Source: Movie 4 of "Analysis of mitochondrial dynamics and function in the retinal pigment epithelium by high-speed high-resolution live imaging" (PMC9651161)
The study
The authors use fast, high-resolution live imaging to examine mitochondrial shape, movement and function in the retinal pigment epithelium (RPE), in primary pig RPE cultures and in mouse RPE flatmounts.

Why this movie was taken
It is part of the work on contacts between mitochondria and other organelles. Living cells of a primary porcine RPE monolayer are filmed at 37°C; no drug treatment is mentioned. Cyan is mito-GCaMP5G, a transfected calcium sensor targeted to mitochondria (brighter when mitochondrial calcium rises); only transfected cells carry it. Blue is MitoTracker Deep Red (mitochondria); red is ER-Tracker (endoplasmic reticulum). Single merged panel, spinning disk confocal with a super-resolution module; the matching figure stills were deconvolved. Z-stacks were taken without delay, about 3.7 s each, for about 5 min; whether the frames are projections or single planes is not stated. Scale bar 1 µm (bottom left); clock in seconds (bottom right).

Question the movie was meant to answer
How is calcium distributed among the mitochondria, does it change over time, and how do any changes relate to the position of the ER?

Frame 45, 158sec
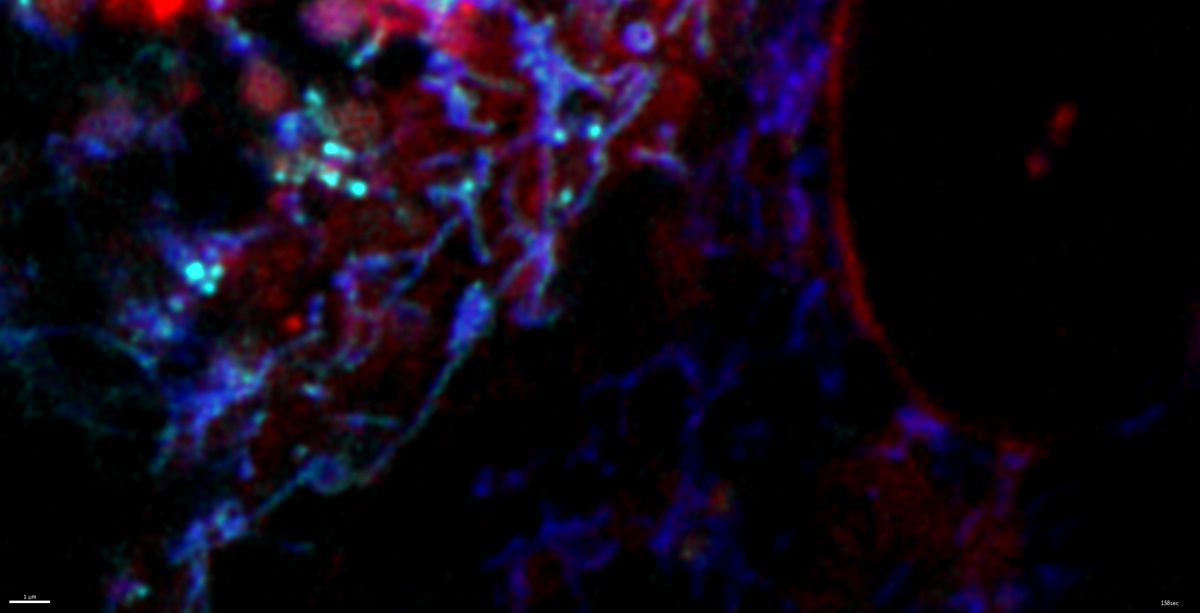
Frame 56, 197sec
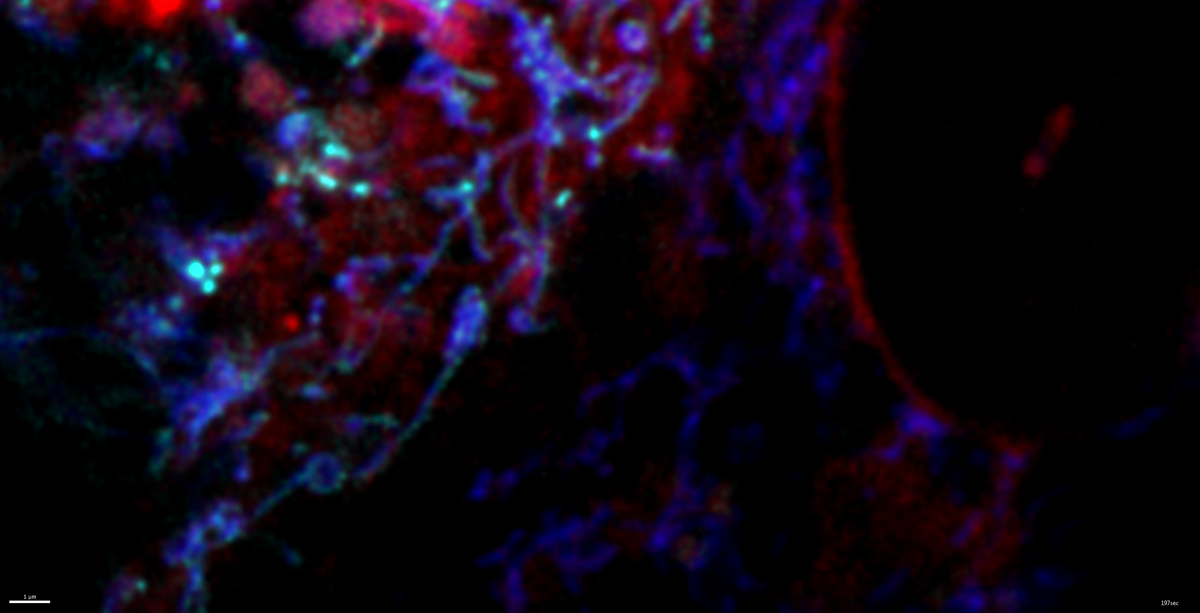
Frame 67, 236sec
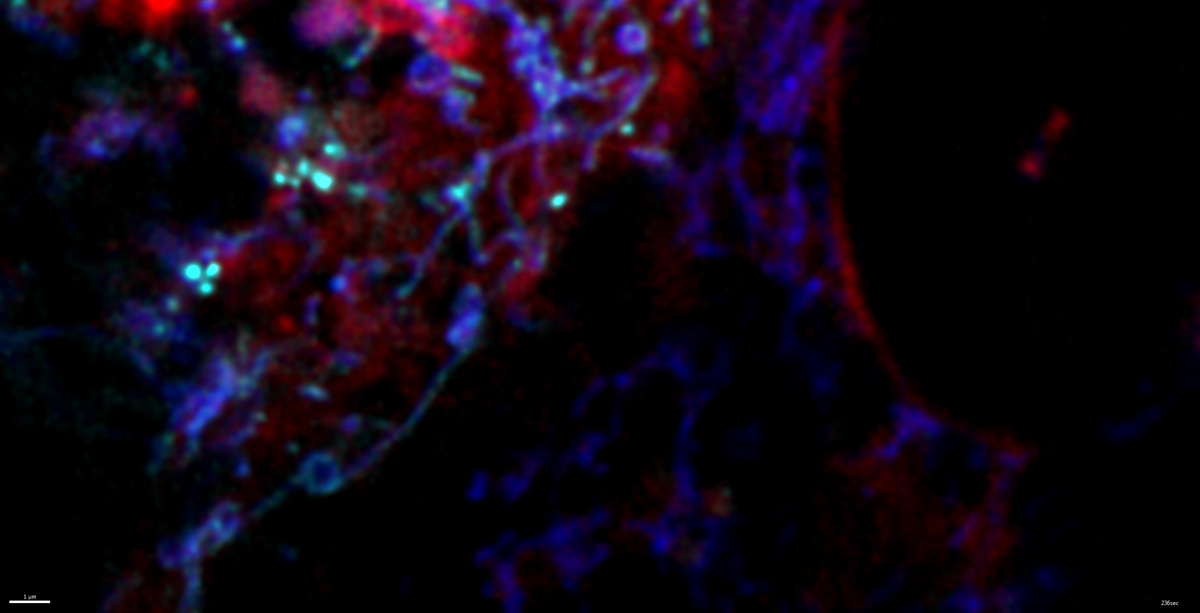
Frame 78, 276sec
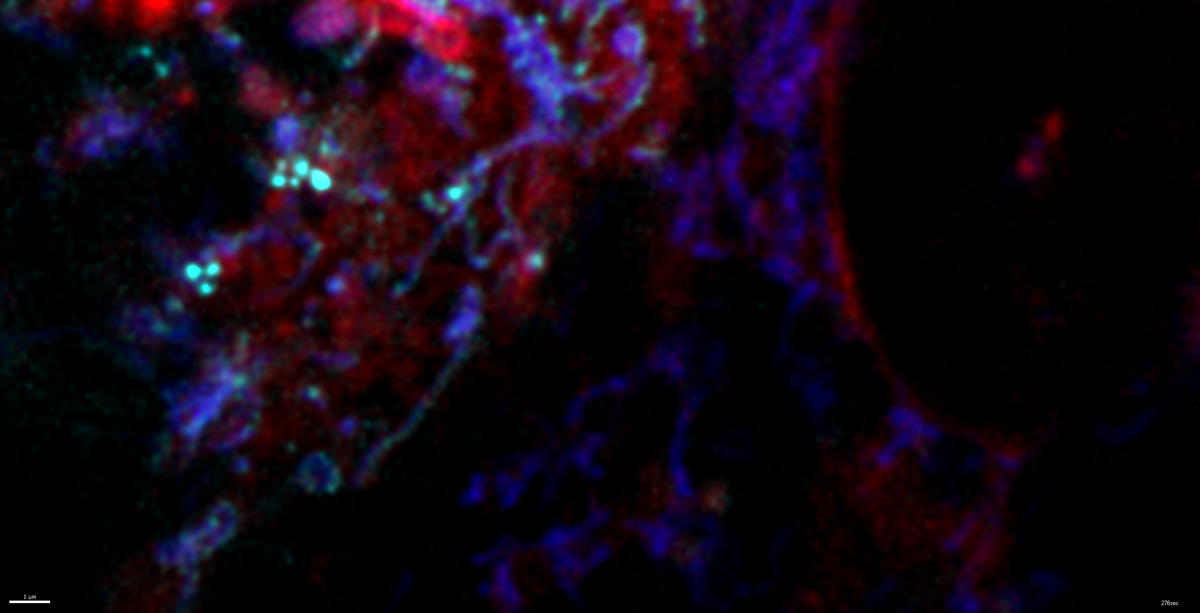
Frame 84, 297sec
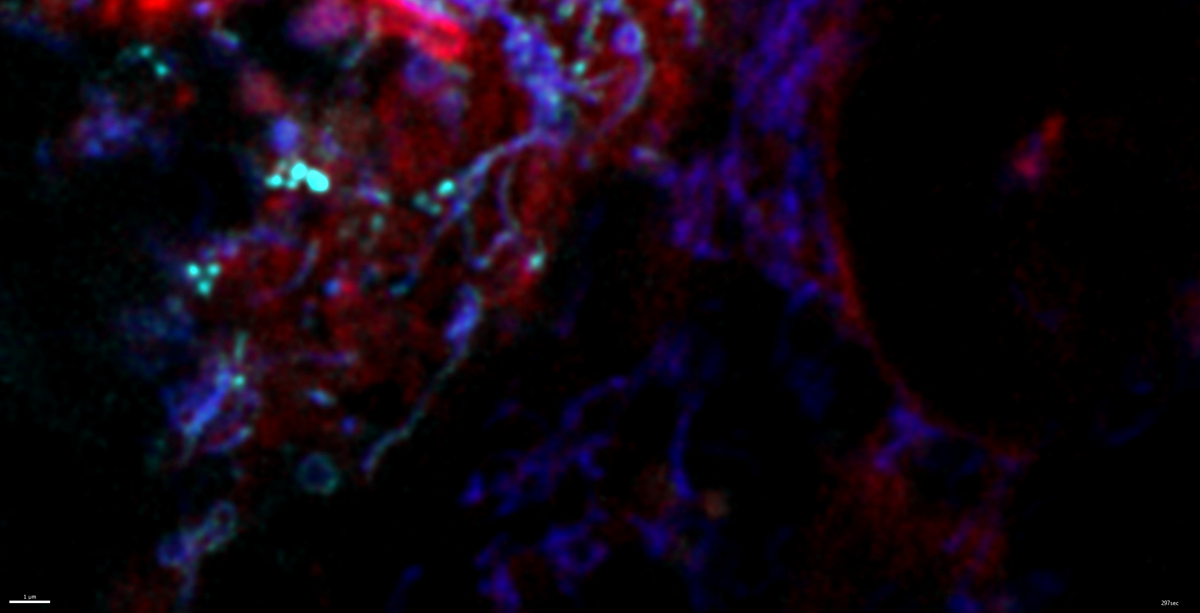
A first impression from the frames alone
A second bright body runs over 1 µm into an ER-dense pocket, stops, dims and then stays visible. The body is parked and intense in frame 74, sits at the base of the curved tubules in frame 76, and is clearly dimmer in frame 78 while remaining there to frame 84. Unlike the first docking it does not disappear, so defocus is a weaker explanation. Its whitish-pink appearance in the merge after docking means ER-Tracker overlaps it. Losing matrix calcium on reaching dense ER is the reverse of simple ER-to-mitochondrion loading. It could mean export back to the ER through NCLX and SERCA, a permeability-transition release, or transfer to the adjoining tubule, which barely brightens.

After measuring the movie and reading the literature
Bright mitochondrial speck moves, stops and partly dims
A small speck of mitochondrial calcium-sensor signal runs about 1.5 µm in some 10 seconds, stops at the foot of some mitochondrial tubules and loses about a third of its displayed brightness, but the two mobile specks in this cell also dimmed during other moves where the surrounding ER did not get denser.

The tests that would settle this cannot be run here. The body is clipped before docking, cyan hides the MitoTracker beneath it, depth is unknown, and no ER calcium sensor or inhibitor was used. What follows is one docking in one cell.

The event itself is real. A compact mito-GCaMP-bright body runs about 1.5 µm in three intervals, stops at the foot of the curved tubules, and falls from about 33-35 to 21 between frames 76 and 77, staying at 17-23 to the end. Static bright bodies do not fall then and the field does not drift.

Is dense ER the trigger? One result favours it: close to the dock ER is about 17% brighter than where the body had waited (75 against 64), although the wider ring changes little (65 against 61). More results go against it. By hand count, the two mobile bodies dimmed by 35% or more in 6 of 8 displacements; in five of those six, wide-ring ER rose by no more than about 3 units or fell. At the lower site ER rose from 38 to 61 between two equally bright periods. The white merge colour is ER red that was there before arrival (85 before, 91 after) beside a dimmer cyan.

What remains is that dimming goes with moving. A depth change would do this: the body dips in transit at frame 75 and recovers at 76. Yet it stays dim for eight frames after stopping, so blur alone fails. Contact with a tubule is a serious rival: the fade at frames 11-14 also came as the body closed on a tubule. But the local signal then fell from 74-79 to 28-35 and was not simply relocated, and the tubule rise after the present docking stays within earlier values. I cannot separate depth, contact and intrinsic calcium or pH change. Gaussian fits suggested widening, which clipping probably explains but defocus could too.

Export through NCLX and SERCA is known in heart cells (PMC9317594); stronger ER contact went with retained matrix calcium elsewhere (PMC13107556). Neither was tested here. The source paper follows the other body in Fig. 4A and leaves this one unmarked. The other movies decoded carry no calcium sensor.

Verdict: the observation stands; the claim that reaching dense ER unloads the mitochondrion is not supported. Seen: run, stop, partial dimming, and similar dimming in other moves. Untested: identity and every mechanism. It is an ordinary, unremarked event, worth little without z-stacks and an unclipped signal.

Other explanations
(1) Depth/sampling change with movement: about 35%; for: dips during motion; against: no broadening versus frames 47-58, stable plateau; untested because projection or plane is not stated.
(2) Contact or transient fusion with a tubule: about 25%; for: the frames 11-14 and 76-77 falls occurred as the body closed on a tubule, and one nearby segment rose; against: that rise is within earlier values, and at frames 8-18 the local green sum fell from 74-79 to 28-35, i.e. signal was lost and not simply moved nearby.
(3) Intrinsic calcium or pH fluctuation (cpEGFP sensor is pH-sensitive): about 20%; untested.
(4) Calcium export to ER (NCLX/SERCA): about 10%; for: close-ring ER 64 to 75 at the dock; against: fades without ER rise and brightness retained as ER rose; inhibitor test cannot be run.
(5) Permeability transition: about 4%; the partial fall and plateau fit poorly; no potential dye.
Rejected: bleaching (one-frame timing, stable neighbours); white merge as proof of contact (red pre-existed, cyan dimmed). Remaining few per cent: unlisted causes.

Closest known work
Nearest, opened: PMC9651161 (source): same cell and body; attributes the upper body's change to ER-mediated calcium transfer; this body's docking is not described.
PMC9317594 (opened passages): NCLX lies near SERCA and supports mitochondrion-to-SR calcium transfer in cardiomyocytes; same proposed direction, no single-organelle docking.
PMC13107556 (opened passages): mito-GCaMP6s with ER-contact manipulation; more contact goes with higher retained matrix calcium, contrary to loss on contact.
PMC3981180 (opened passages): pH/potential flashes between contiguous mitochondria without matrix exchange; different probe and sign.
Not opened (abstracts only): PMC3228761, spontaneous ionic transients in single astrocyte mitochondria; PMC3359327, kiss-and-run fusion/fission patterns.
Left as new: only the description of this one unremarked run and partial dimming.

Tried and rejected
My first draft said ER near the dock was no denser and that the earlier fade happened with little travel; a check showed close-ring ER 17% higher and a check showed the earlier fade was a shift toward a tubule, so both statements were narrowed. B minus G as MitoTracker: invalid under cyan. Gaussian fits gave wider docked spots (volume 49.7 to 41.7); unclipped frames 47-58 have the same profile, so I attribute the widening to clipping, but it is a result that could also mean defocus or spreading. Tubule brightening as transfer: within earlier range. Automatic drop count: linking imperfect. One tracker (8 px search) lost the body at the run; a check used instead. Nine searches found no report of this event.

